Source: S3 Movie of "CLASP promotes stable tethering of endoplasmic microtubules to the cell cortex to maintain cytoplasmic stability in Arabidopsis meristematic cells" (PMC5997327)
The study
The authors compare wild-type Arabidopsis thaliana with the null mutant clasp-1, which lacks the microtubule-associated protein CLASP. They examine the microtubules that run through the cell interior, and the cytoplasm and vacuoles, in living root tips.

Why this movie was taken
It is part of the comparison of the cytoplasm in the two genotypes. Root cells, captioned as division stage, express free GFP from the UBQ1 promoter. GFP fills the cytoplasm (light grey) and is excluded from vacuoles, so the large dark areas inside cells are vacuoles. Top panel: wild type (label WT). Bottom panel: clasp-1. The coloured outlines are tracings added by the authors; each colour follows one vacuole or vacuole region over time. Confocal time-lapse, one frame every 4 s, 20 frames, about 80 s in all. No clock or scale bar is visible in the frames.

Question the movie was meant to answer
How do the cytoplasm and the shape, size and position of the vacuoles behave over time in each genotype, and do the two genotypes differ?

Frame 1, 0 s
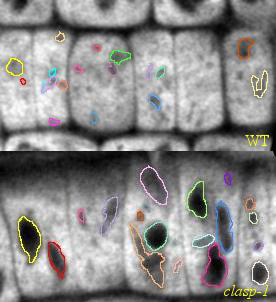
Meristem cells in the root tip divide before they expand, so they stay packed with cytoplasm and keep their vacuoles small. In other work, young vacuoles form narrow tubules, and photobleaching shows that most share one connected lumen even when a single section shows separate pieces (PMC11635288). Actin and myosin help shape them (PMC6801981). Microtubules run beneath the plasma membrane and also through the cell interior, where they could help organise cytoplasm and organelles. CLASP binds and stabilises microtubules, so the experiment asks whether losing it alters the interior, including vacuole form and movement.

At the start, the wild-type cells are filled almost wall to wall with GFP-bearing cytoplasm. Their traced vacuoles are small and scattered, several are only faintly dark, and one cell has none traced. Faint profiles probably mark vacuoles thinner than the optical section, which therefore include some GFP signal from cytoplasm above or below.

Several clasp-1 cells already differ: they hold large, rounded, elongated or lobed vacuoles, some nearly black and so probably spanning the section's depth. The mutant cells are not uniform, though; the cell between the one with the large oval vacuole and the middle cell holds only slim, pale profiles, much like wild type. Large vacuoles could reflect fusion or enlargement without CLASP, but also earlier exit from division, a different cell type or a different section depth. One plane cannot show whether neighbouring profiles connect, and motion cannot yet be judged.

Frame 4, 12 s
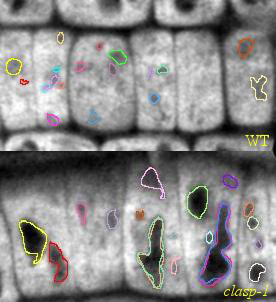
Within seconds, the clasp-1 vacuoles reshape and link up, while wild-type vacuoles largely hold their positions. In one mutant cell, the rounded vacuole narrows by 8 s, then by 12 s is continuous with the lobed vacuole below it. That vacuole's thin side arm is no longer sharp, but a dusky patch stays where it lay, so the arm has probably sunk just out of the section rather than retracted. In the neighbouring cell, the elongated vacuole, at first only touching the lobed one beneath it, joins it through a narrow waist. The waist could be a newly fused membrane neck, or an existing tubule that has moved into the optical plane; whether the pairs stay joined will help to tell these apart. Other mutant vacuoles draw out tails, and a pale one shrinks abruptly by 4 s, perhaps by leaving the plane.

Wild-type vacuoles change only modestly: one U-shaped profile becomes branched, and no traced pair joins. Actomyosin probably pulls on vacuoles in both genotypes; without CLASP, interior microtubules may restrain them less, but this remains a guess.

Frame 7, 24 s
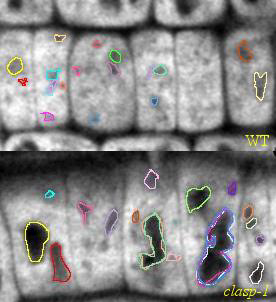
The clasp-1 vacuoles keep remodelling, and one apparent fusion proves reversible. In the middle mutant cell, the joined vacuole shows as two separate profiles at 16 s, touches end to end at 20 s and is continuous again by 24 s. Its lower tail drops out of the sharp profile by 20 s, leaving a hooked foot, but a grey patch persists at the old site between brighter cytoplasm on both sides. The tail has therefore probably dipped below the section instead of withdrawing. Both this and the quick reversal fit a lasting, connected vacuole passing in and out of the optical plane better than repeated fission and fusion, though they exclude neither.

In the neighbouring cell the pair stays joined, and the waist darkens as if more of the connection has entered the plane. Its upper arm broadens markedly, and the small vacuole beside the waist merges into its profile by 16 s. The rounded vacuole above indents, sends out two prongs by 20 s, then becomes wedge-shaped, probably as cytoplasmic strands or actin push and pull on its membrane.

Wild-type vacuoles change outline too, with the branched one becoming forked, but they stay small and near their places. Both genotypes therefore remodel; the mutant's larger vacuoles sweep through more cytoplasm.

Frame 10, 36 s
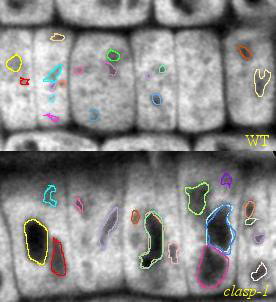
The second clasp-1 pair now comes apart in this plane, while the middle cell's vacuole stays continuous. In the separating pair, the waist pinches by 28 s; by 32 s the profiles are traced separately, and at 36 s they still abut. The lower one has paled, suggesting that it is thinning or shifting within the section, so the bridge may simply have left the plane, although true fission would look similar here.

The middle vacuole smooths into a curved tube by 32 s, then regains a narrow foot. The wedge-shaped vacuole flattens at its upper edge, then pushes out two horns as it pales. Such rapid reshaping implies a pliable membrane, probably moved by local actomyosin forces rather than by changes in water content. The pale vacuole near the middle cell's upper end shrinks and vanishes.

Wild-type vacuoles also reconfigure: one fork deepens, closely associated small profiles separate, and a faint one disappears. Dynamic connections are therefore probably not unique to clasp-1; its larger vacuoles make them more conspicuous.

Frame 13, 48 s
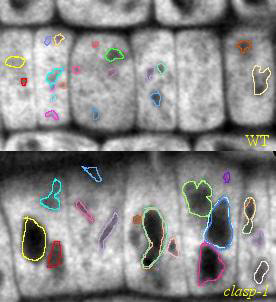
The clasp-1 vacuoles keep changing shape, and one swells in cross-section too fast for growth. The horned vacuole in the pair's cell broadens by 40 s, then becomes a deeply notched, lobed body that abuts its neighbour at 48 s. It stays greyer than that neighbour, so the vacuole has probably shifted or flattened into this plane rather than taken up water; the notches may be cytoplasmic strands or actin indenting its membrane.

The separated pair still touches without rejoining. Its lower member dents at 40 s, recovers, then narrows as it darkens, so its earlier paling was more likely a shift in depth than lasting thinning. In the cell with the large oval vacuole, the smaller vacuole beside it broadens and presses against it at 40–44 s, with almost no bright cytoplasm left between them. Beside the middle cell's tube, a dusky patch darkens by 48 s, probably as a limb just out of the section rises toward it. In the narrow cell at the opposite end, two small vacuoles link by 44 s and keep a slender neck at 48 s, again fitting either fusion or a tubule entering the section.

Wild-type vacuoles remodel as quickly on a smaller scale: one prong of the fork shortens, then two blunt prongs return. The genotypes therefore differ more clearly in vacuole size than in whether vacuoles move.

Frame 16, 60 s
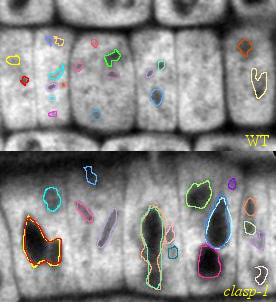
Two clasp-1 vacuoles gain lobes as neighbours come to read as one body with them. In the cell with the large oval vacuole, the smaller vacuole that has pressed against it since about 40 s is outlined together with it at 60 s, and the shared boundary is now broad. A lighter seam still crosses that boundary, much darker than cytoplasm but paler than either vacuole. It may be a thin layer of cytoplasm between two pressed membranes, or a shallow part of one connected vacuole. Nothing new opens abruptly here, so close contact or a lasting link that has rolled into the plane fits at least as well as fusion.

In the middle cell, a grey profile emerges below the vacuole at 56 s, then darkens and joins it by 60 s, extending the tube toward the cell's lower end. It emerges from the grey patch left where the earlier tail sank, so the same deeper limb has probably risen back into the section. The dusky patch beside the tube fades at the same time, as if another limb has moved or changed depth.

Elsewhere links are lost: the slender neck between two small vacuoles is gone by 52 s, and the notched vacuole smooths and pulls away from its neighbour. Wild-type vacuoles keep reshaping nearly in place: the fork deepens and the largest vacuole in the wide cell darkens, with no comparable large joined bodies. The genotypes thus still differ mainly in vacuole size and the extent of rearrangement.

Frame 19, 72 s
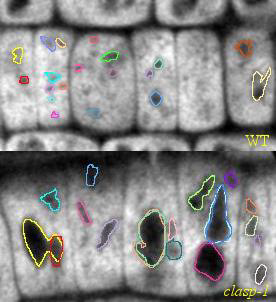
The clasp-1 vacuoles undo both recent joinings, so neither gives a lasting larger body in this plane. In the cell with the large oval vacuole, the broad boundary persists at 64 s, still crossed by a paler seam, narrows by 68 s and is a thin pinch at 72 s, where the smaller lobe is again traced separately. Two bodies pressed together and tilting through the section would look like this, whether or not they share a lumen; fusion followed by fission remains possible but is not needed.

In the middle cell, the lower extension greys and is traced apart at 68 s, then loses its sharp edge by 72 s, but its site stays greyer than the cytoplasm on either side. The limb has therefore probably sunk back below the plane, as the tail did at 20 s. The upper tube meanwhile broadens into an oval. A side profile, separate at 64 s, becomes its hooked lobe, with a small notch of cytoplasm left between them. Vacuole contents may be shifting from the foot into the body, but one plane cannot show this. The formerly notched vacuole narrows into a dumbbell, probably under local actomyosin forces.

Wild-type vacuoles also reshape, the forked one drawing out a thin arm, but stay small and near their places.

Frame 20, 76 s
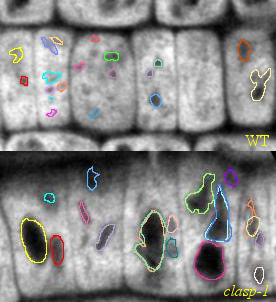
The clasp-1 vacuoles that had shared a broad boundary now round off against each other. The large vacuole's pointed lower tip and the corner facing the smaller one become a smooth oval within 4 s, suggesting that local pulling on a pliable membrane has eased. The two are traced apart, yet the narrow space between them stays much darker than cytoplasm at their closest point. They are therefore still touching or nearly so, and a link out of plane cannot be excluded.

The dumbbell-shaped vacuole swells at its lower end until it abuts the tapering vacuole, whose upper arm narrows and bends. Vacuole contents or section depth may have shifted, but contact alone does not show fusion. In the narrow end cell, the two small vacuoles linked at 44–48 s again share a slender neck, as a persistent tubule crossing the section would. In the middle cell, the cytoplasmic notch opens wider around the hooked lobe.

The wild-type forked vacuole regains its second prong without leaving its place. Over the whole movie, both genotypes remodel within seconds, but most of these clasp-1 cells have larger vacuoles that rearrange more extensively. The mutant cell with only slim vacuoles changes about as little as wild type, so rearrangement follows vacuole size as well as genotype. This fits a role for CLASP in organising the interior, though one plane and few cells cannot identify the mechanism.

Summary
Meristem cells are packed with GFP-bearing cytoplasm, and their vacuoles behave as pliable compartments, probably moved by actomyosin forces. The traced wild-type vacuoles are small and scattered; clearly dark vacuole fills about 0–4% of each of these cells' sections on average. Three clasp-1 cells hold large, rounded or lobed vacuoles filling about 22–42%, whereas a fourth has only slim ones (about 2%). In clasp-1, two pairs appear continuous by 12 s. One shows as separate profiles at 16 s and is continuous again by 24 s; the other is traced apart from 32 s but remains close or touching. In the cell with the large oval vacuole, a smaller vacuole presses against it from about 40 s, shares a broad boundary with a pale seam at 60–68 s, and rounds away by 76 s without clearly separating. The middle cell's vacuole loses its lower limb at 20 s, regains it at 56–60 s and loses it again by 72 s, leaving a grey patch each time. Wild-type vacuoles also reshape within seconds, but stay small and near their places. Reversible joins and persistent grey patches fit connected vacuoles moving through the section, though fusion and fission remain possible.

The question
The movie answers partly. Most of these clasp-1 cells have larger, more varied vacuoles than the traced wild-type cells. Wild-type vacuoles change outline too, so motion itself does not separate the genotypes. Brightness changes by about 8–12% between frames in the three vacuole-rich mutant cells and by about 3–4% in wild type, noise included; the mutant cell with slim vacuoles also changes by about 4%. The greater rearrangement therefore follows the larger vacuoles, and most of these stay in the same region of their cell. In a companion movie of wild-type roots, cells treated with the microtubule-depolymerising drug oryzalin also hold larger vacuoles than solvent controls, and these still reshape and join. That supports a role for microtubules in restraining vacuole size, and suggests that intact microtubules are not needed for the motion. Few cells, one plane, no scale bar and possible differences in depth, cell type or developmental stage prevent a conclusion about how CLASP acts, and microtubules are not visible here.

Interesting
1. Two large clasp-1 vacuoles remain close or touching after their waist disappears, through 76 s. They may share a hidden tubule or be tethered. In wild-type roots, photobleaching found 95% of measured vacuoles connected, including ones that looked separate in one section (PMC11635288). I am confident of the proximity, but not its cause. The same photobleaching test in clasp-1, with fast volumetric imaging of a tonoplast marker, would decide.

2. Vacuole size varies within each genotype: untraced cells in the adjacent wild-type file contain larger dark bodies, and one clasp-1 cell has only slim vacuoles. If the dark bodies are vacuoles, cell type or depth matters even when CLASP is present; in late meristematic root epidermis, shorter trichoblasts have smaller vacuoles than longer atrichoblasts (PMC4384535). I am confident of the contrast, not of the cell types. Three-dimensional vacuole volumes in matched cell files and positions would test this.

3. Two pairs of wild-type cells share thin cross walls and flank a wider, rounded cell, suggesting recent divisions beside an undivided cell. In one pair, a cell has traced vacuoles while its partner shows only faint, untraced grey streaks. Vacuoles may be inherited unevenly, or the section may miss them; I am unsure. Following tonoplast-marked cells in three dimensions through division would distinguish these.

